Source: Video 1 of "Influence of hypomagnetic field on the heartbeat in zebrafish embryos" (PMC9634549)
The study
The authors raise wild-type (AB) zebrafish embryos at 23°C either in the normal geomagnetic field (51.7 µT) or in a near-zero "hypomagnetic" field made with Helmholtz coils, under a 16 h light/8 h dark cycle or constant light. They follow survival, body form and heartbeat.

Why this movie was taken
It is one of several supplementary videos showing examples of individual embryos from the hypomagnetic groups. The file has no informative caption, so the lighting regime, age and individual are not known. It is a single-panel, greyscale transmitted-light view of one unstained fish, with no fluorescent marker; contrast comes from the tissue itself. In the study's heart recordings, fish were not anaesthetised, so whole-body shifts can occur, and a monochrome camera took 2000 images at 100 frames per second; whether this clip keeps that rate is not stated. No clock or scale bar is visible in the frames supplied.

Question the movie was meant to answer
What do the body form and any internal movement, such as heartbeat, look like in an embryo developing in the hypomagnetic field?

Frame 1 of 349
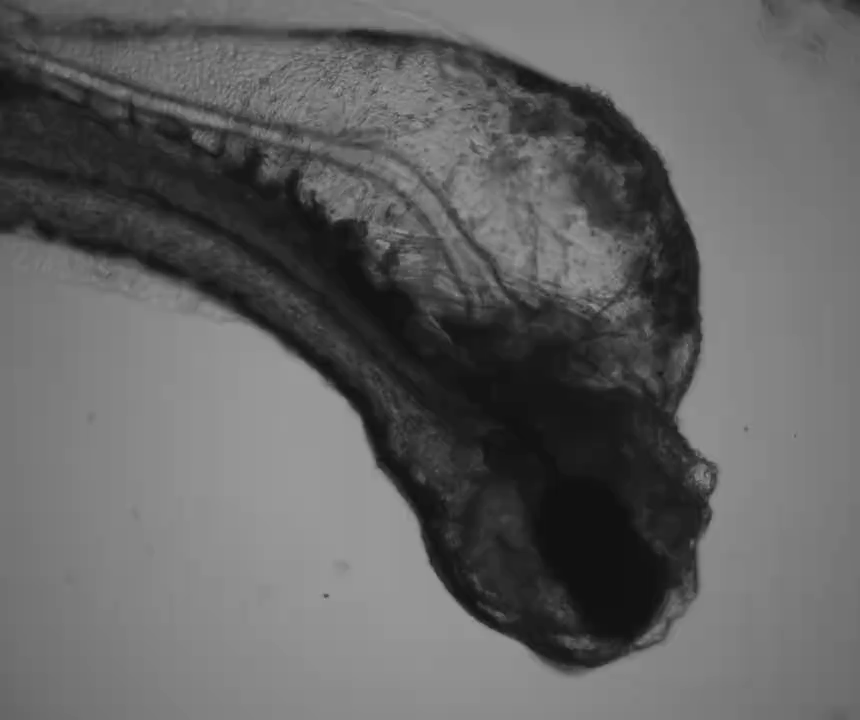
This is the head and front trunk of a zebrafish, already past early embryogenesis because the eye is densely pigmented. It lies with its back toward the lower edge and its belly uppermost. Normally a two-chambered heart sits ventrally just behind the head: the atrium collects venous blood and the ventricle pumps it to the gill arches and aorta, while the pericardium, kidneys and skin keep body fluid in balance. The movie probes whether development in a near-zero magnetic field leaves body form and heartbeat intact.

This fish is severely abnormal. Its ventral body wall balloons around a translucent, probably fluid-filled space, consistent with edema of the pericardial and yolk or abdominal region, and the trunk arches backward around it, with the dorsal side concave. A pale, double-walled tube crosses the space toward the base of the head; it is probably stretched gut, though a vessel or elongated heart tube remains possible until it shows peristalsis, blood flow or beating. Fine strands, perhaps vessels or stretched tissue, span the cavity near the head, where dense tissue hides any clear heart chambers.

Edema often accompanies poor cardiac output in zebrafish, but kidney or osmotic failure can also cause it. One frame cannot show whether the heart beats, nor one fish that the field is responsible.

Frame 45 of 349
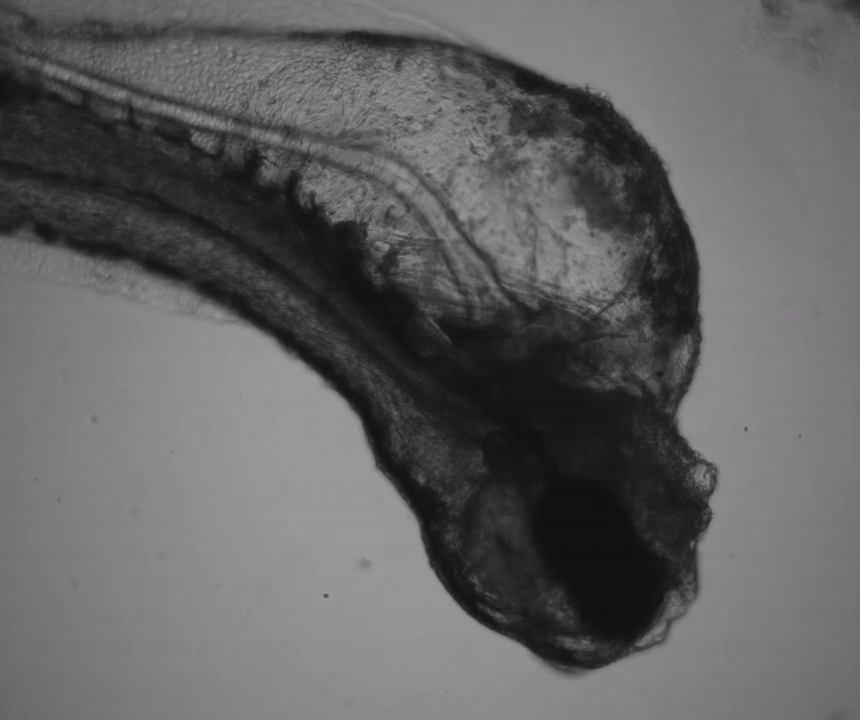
The heart is beating. In a small, paler window of tissue behind the throat, where the head meets the front of the swelling, a patch of heart wall twitches twice, at about frames 19 and 41, and lies nearly still between. Each twitch shifts only a spot about a quarter of the eye's length across, so it is easily overlooked. The fish is therefore alive. If the clip kept 100 frames per second, beats 22 frames apart would mean about 270 per minute; zebrafish embryos at 22°C beat about 140 to 170 times per minute (PMC2291041), so the clip's true rate is uncertain and the heart rate cannot be read from it.

The trunk keeps its arch, with no swimming twitch. The tube also keeps its course and width, with no travelling constriction and no pulse in step with the heart, which makes an elongated heart tube unlikely. Fine cross-ribs along its rear part, sharper now mainly because compression has eased, favour gut, probably folded lining or circular muscle. The dark, branched projections along the cavity's dorsal wall are probably melanophores of the body lining, spread where the edema has pulled gut and trunk apart.

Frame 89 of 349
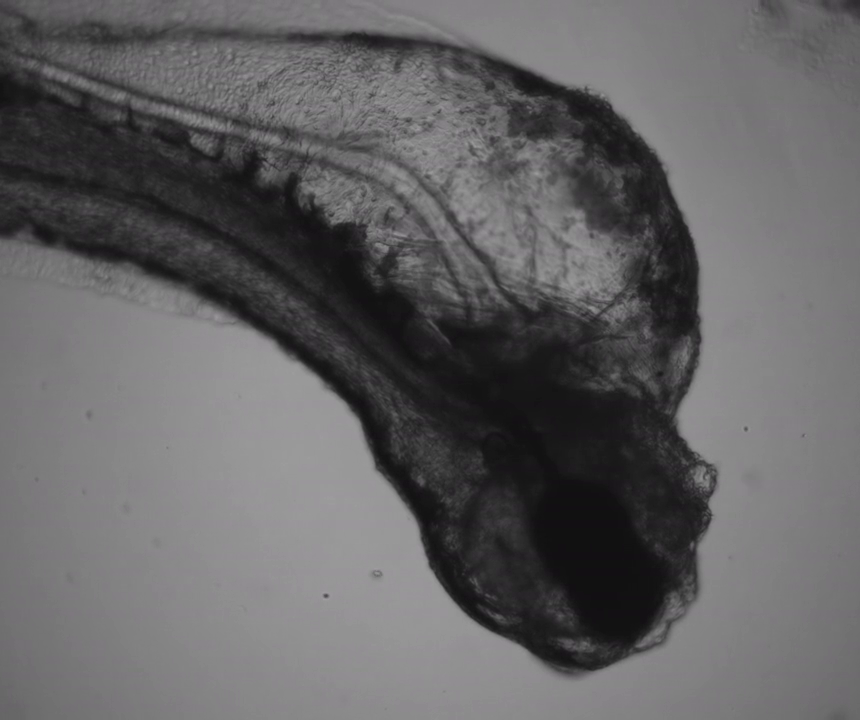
The heart beats twice more, at about frames 64 and 85, keeping the same spacing of roughly 22 frames. Each excursion rises within three or four frames, falls back over about five and is followed by a longer rest, as expected of a contraction that empties a chamber and a pause in which it refills, although the tissue is too dense to tell atrium from ventricle. The fine strands beside the heart region do not move with it, so they are probably not attached to the beating wall, and their stillness says nothing about its strength.

The trunk and tube show no twitch or gut wave; the whole fish shifts by about a hundredth of an eye length without bending. In the water, one small body moves toward the head while fainter specks drift slowly the other way.

The small rounded grains over the rear of the cavity keep their pattern. They are therefore more likely cells or texture of the stretched body wall than blood cells in flow, and no stream of blood cells is visible elsewhere despite the beating heart.

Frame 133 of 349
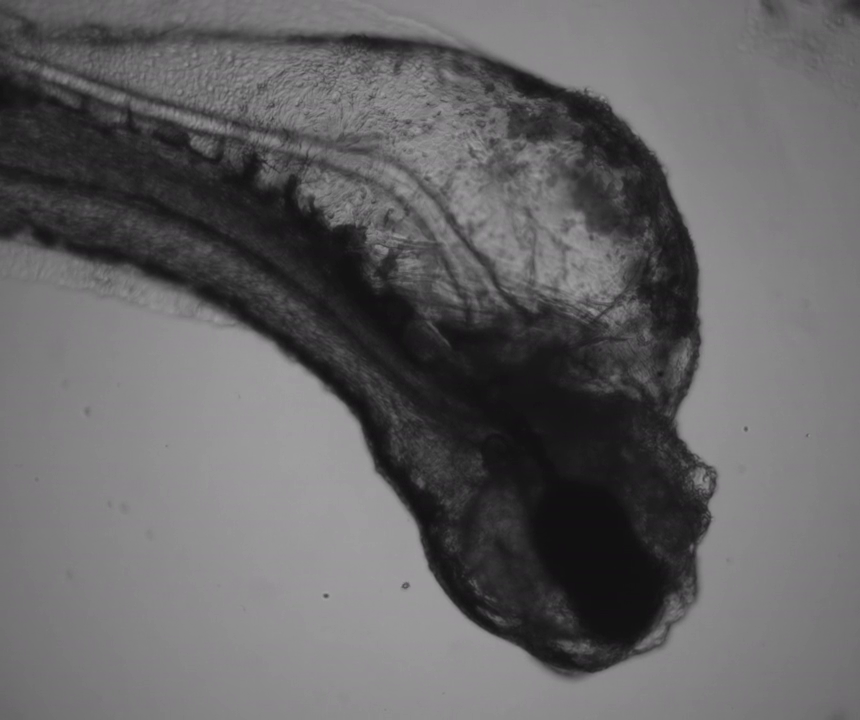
The heart keeps its rhythm, twitching at about frames 107 and 129 while the rest of the fish stays still; the mouth and eye show no movement. At each twitch the patch of heart wall is drawn inward, away from the ventral skin, and a small fold beside it is tugged slightly, but the motion dies out within a fraction of an eye length. The larva is thus living despite the loose, ragged tissue edging its snout and lower head, which could be locally failing skin, though that is a guess.

Outside the fish, a small oval body travels steadily toward the head, turning between rounded and elongated profiles. It weaves from side to side about once every 13 frames, a regular wobble that fits the corkscrew swimming of a protist much better than a particle carried by a current.

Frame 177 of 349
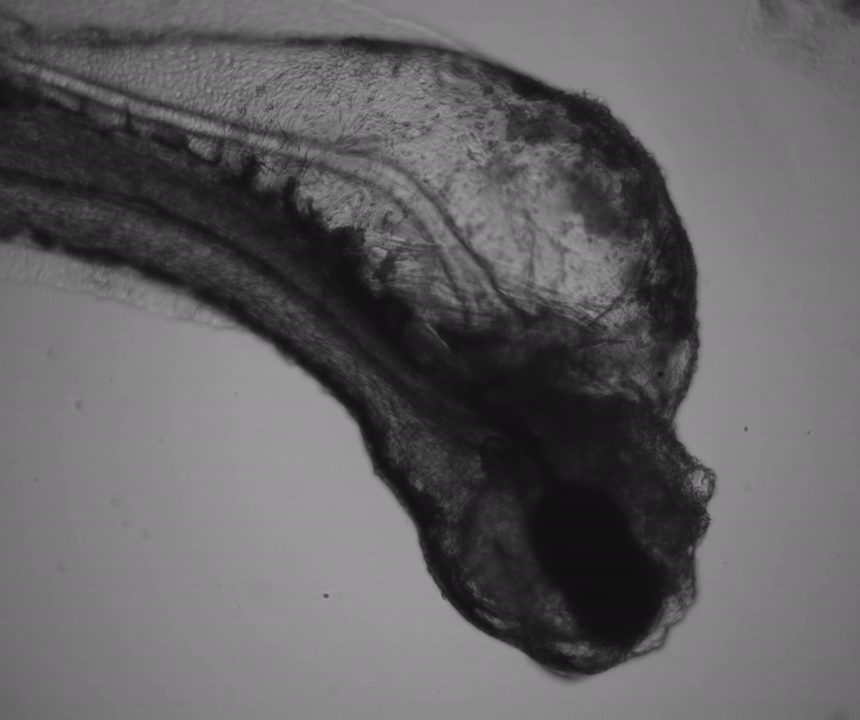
The heart beats on, at about frames 150 and 172, still 22 frames apart. So far the spacing has varied by no more than about a frame either way, which means the pacemaker and conduction within this heart work regularly even in so deformed a body. The pumping looks ineffective, though: no moving blood cells show in the trunk, whereas other fish filmed in this study show flickering streams along the main trunk vessels. Either little blood is circulating here, or dense trunk tissue hides it. The trunk and gut-like tube show no twitch or gut wave, and the whole fish slides slowly without bending.

The small oval body reaches the back of the head, still weaving and changing profile, and becomes hard to see against the dark tissue. Faint specks farther out drift slightly away from the head over the same interval, so one shared current does not explain its approach. That strengthens the case for a swimming protist. Such protists often feed on bacteria around failing tissue, but no feeding or attachment shows here. The fish's lack of response tells little, because so small a contact would probably not trigger an escape even in a healthy larva.

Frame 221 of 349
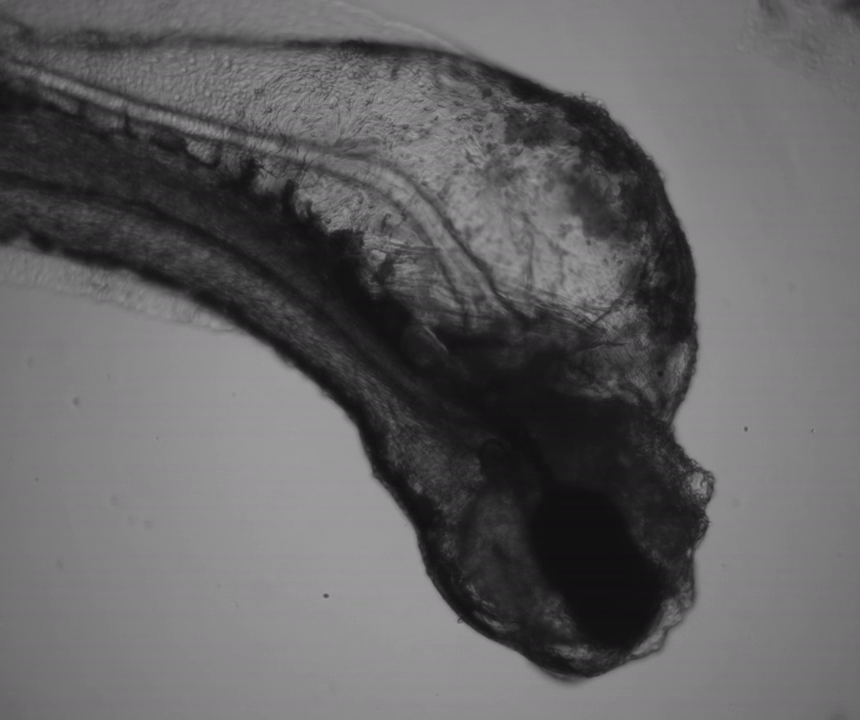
The heart beats at about frames 194 and 217, while the swimming muscles stay idle: the trunk wall and the thin fin fold along the back keep their shape throughout. The trunk still has a fine, oblique, fibre-like texture, probably swimming muscle, so this stillness need not mean that the muscle has been lost. Even healthy larvae rest for seconds between swim bouts, and with the heart active the stillness clearly does not mean death. The gut-like tube shows no wave, which is expected in so short a time. The whole fish goes on sliding slowly toward its back as one rigid body, so this is passive drift or settling rather than muscle action.

The small oval body shows clearly again at the back of the head early in the interval. It follows the skin toward the crown in small, uneven steps, at moments lifting just off the surface. This fits a protist exploring the surface better than a particle carried past or loosely stuck debris, but no feeding is visible.

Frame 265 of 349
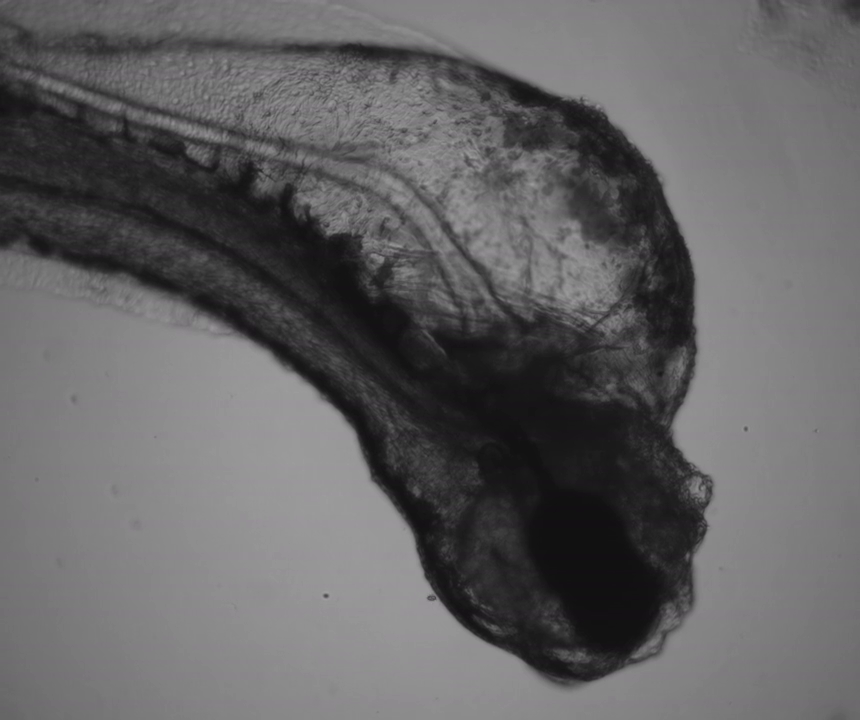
The heart beats at about frames 239 and 261, unchanged in timing. The gut-like tube and the strands still show no pulse in step with it, and no twitch or gut wave appears. A beat this local, in a fish this swollen, fits a heart working inside slack, fluid-filled surroundings that pass on little of its motion; it may also be a small or weakly contracting heart. The whole fish slides a little faster than before, by about a fortieth of an eye length, still without bending.

The small body at the back of the head reverses its earlier creep toward the crown. It edges back along the skin toward the trunk, then pulls clear of the surface into open water, turning between rounded and flattened profiles. Reversing and letting go fit a swimming protist and weaken the idea that it was debris stuck to the skin. Whether it fed during contact cannot be seen.

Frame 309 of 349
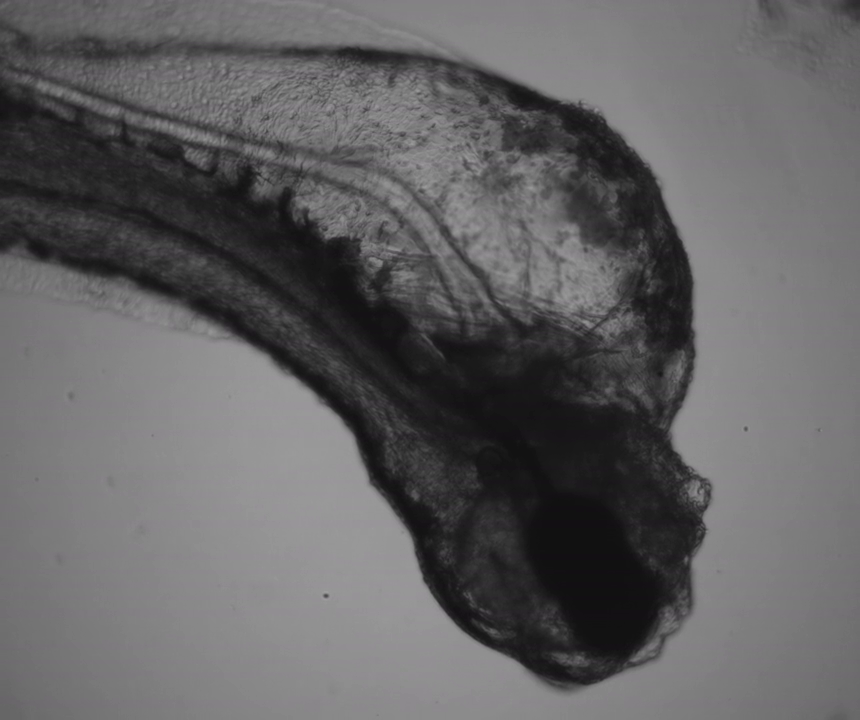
The heart beats at about frames 283 and 305, so the rhythm has run without a missed beat. Still no stream of blood cells shows in the trunk and no twitch or gut wave appears. A beating heart with no visible circulation fits poor output, and poor output could feed the edema, but fluid held around the heart can equally hamper its filling. The swollen cavity keeps its outline, as expected, since edema fluid normally builds up or drains over hours. The fish continues its slow rigid slide.

The small body beside the head lingers just off the skin, then meets the edge of the head again and disappears within a few frames. A swimming protist moving over or under the head would explain this, though its path is lost. Its departure tells us nothing new about the fish's condition.

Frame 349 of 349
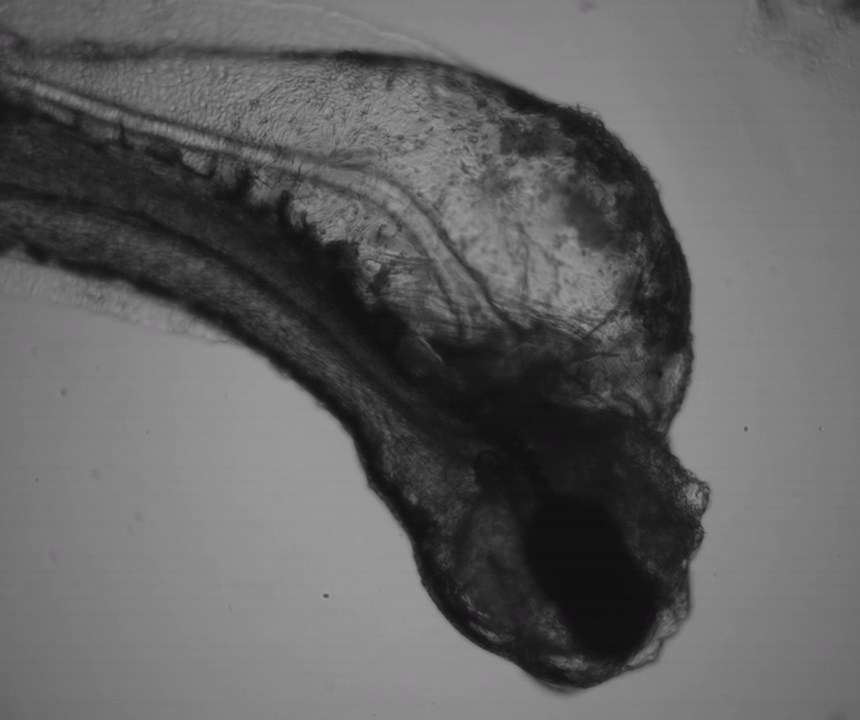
The fish ends the clip with its heart still beating, at about frame 327 and again as the last frame is reached. That makes sixteen twitches since frame 19, spaced 21 to 23 frames apart, with no pause or skipped beat: a small but steady heartbeat. Nothing else moves actively. There is no twitch or gut wave, and no blood stream shows in the trunk.

The whole body goes on sliding slowly toward its back, as it has at a gently rising pace throughout, with the trunk, gut-like tube and head keeping their spacing. A muscle contraction would bend the trunk, so this is probably passive settling or a weak current.

The edema and arched trunk fit failing circulation or failing fluid balance. The heart has not stopped, so the choice lies between a heart that beats but pumps poorly and a kidney or skin failure that came first; this fish cannot show which. Nor can it link the defects to the hypomagnetic field without matched controls. The probable protist does not return.

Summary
In a healthy larva, the heart drives blood through gills and body while kidneys and skin keep fluid balanced. Here fluid balance has failed: from frame 1 the belly wall is ballooned by probable edema, the trunk arches backward, and a gut-like tube crosses the cavity. Yet the heart still beats. A small patch of heart wall behind the throat twitches sixteen times from frame 19 to frame 349, every 21 to 23 frames. No swimming twitch, gut wave or trunk blood stream is visible.

The whole fish also slides slowly toward its back, faster as the clip goes on, by about a seventh of an eye length in all. Its body parts keep their spacing, so this is probably passive drift or settling rather than muscle action.

A small oval body, probably a protist, approaches the head (about frames 45–177), follows the skin toward the crown (to about 221), reverses, pulls clear around frame 261, and disappears at the edge of the head by frame 281.

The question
The movie answers both halves for this fish. Body form is clear in every frame: severe ventral swelling, a backward-arched trunk, a pigmented eye and ragged tissue around the snout. The heartbeat is present and very regular, but small: only a spot about a quarter of the eye's length across moves, and the chambers cannot be told apart. Its rate in beats per minute is not settled. At 100 frames per second it would be about 270, well above the 140 to 170 reported for embryos aged 2 to 5 days at 22°C (PMC2291041), so either the clip's frame rate differs or this heart is fast. One fish without matched geomagnetic controls, and with age and lighting unknown, cannot show that the hypomagnetic field caused these defects.

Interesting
First, the heart keeps a steady rhythm, yet no blood stream is visible in the trunk. The three other fish filmed in this study show clear streams along their trunk vessels. Pacemaking may have survived while output failed, though the denser trunk here could hide weak flow. I am highly confident in the beat, moderately in the poor flow. Blood-cell and heart reporters would test it. Zebrafish embryos can live several days without circulation (PMC7554775), so survival alone does not prove flow.

Second, the probable protist weaves regularly, about once every 13 frames, as it approaches, then follows the skin, reverses and leaves. Swimming is likely. Grazing on bacteria at failing skin is speculation. Higher magnification, sequencing of the water, and comparison of visits to healthy and damaged larvae would help.

Third, severe edema coexists with a beating heart, ragged snout tissue and apparently retained trunk muscle texture. Poor pumping, kidney failure or a leaky skin barrier could each start this. My confidence in any one cause is low. Earlier serial imaging, dextran clearance, skin dye-permeability and touch-response tests, in matched field and control fish, could establish the order. The tube's fine cross-ribs and lack of any pulse in step with the heart make gut its likeliest identity; minutes-long imaging would show whether it still moves.

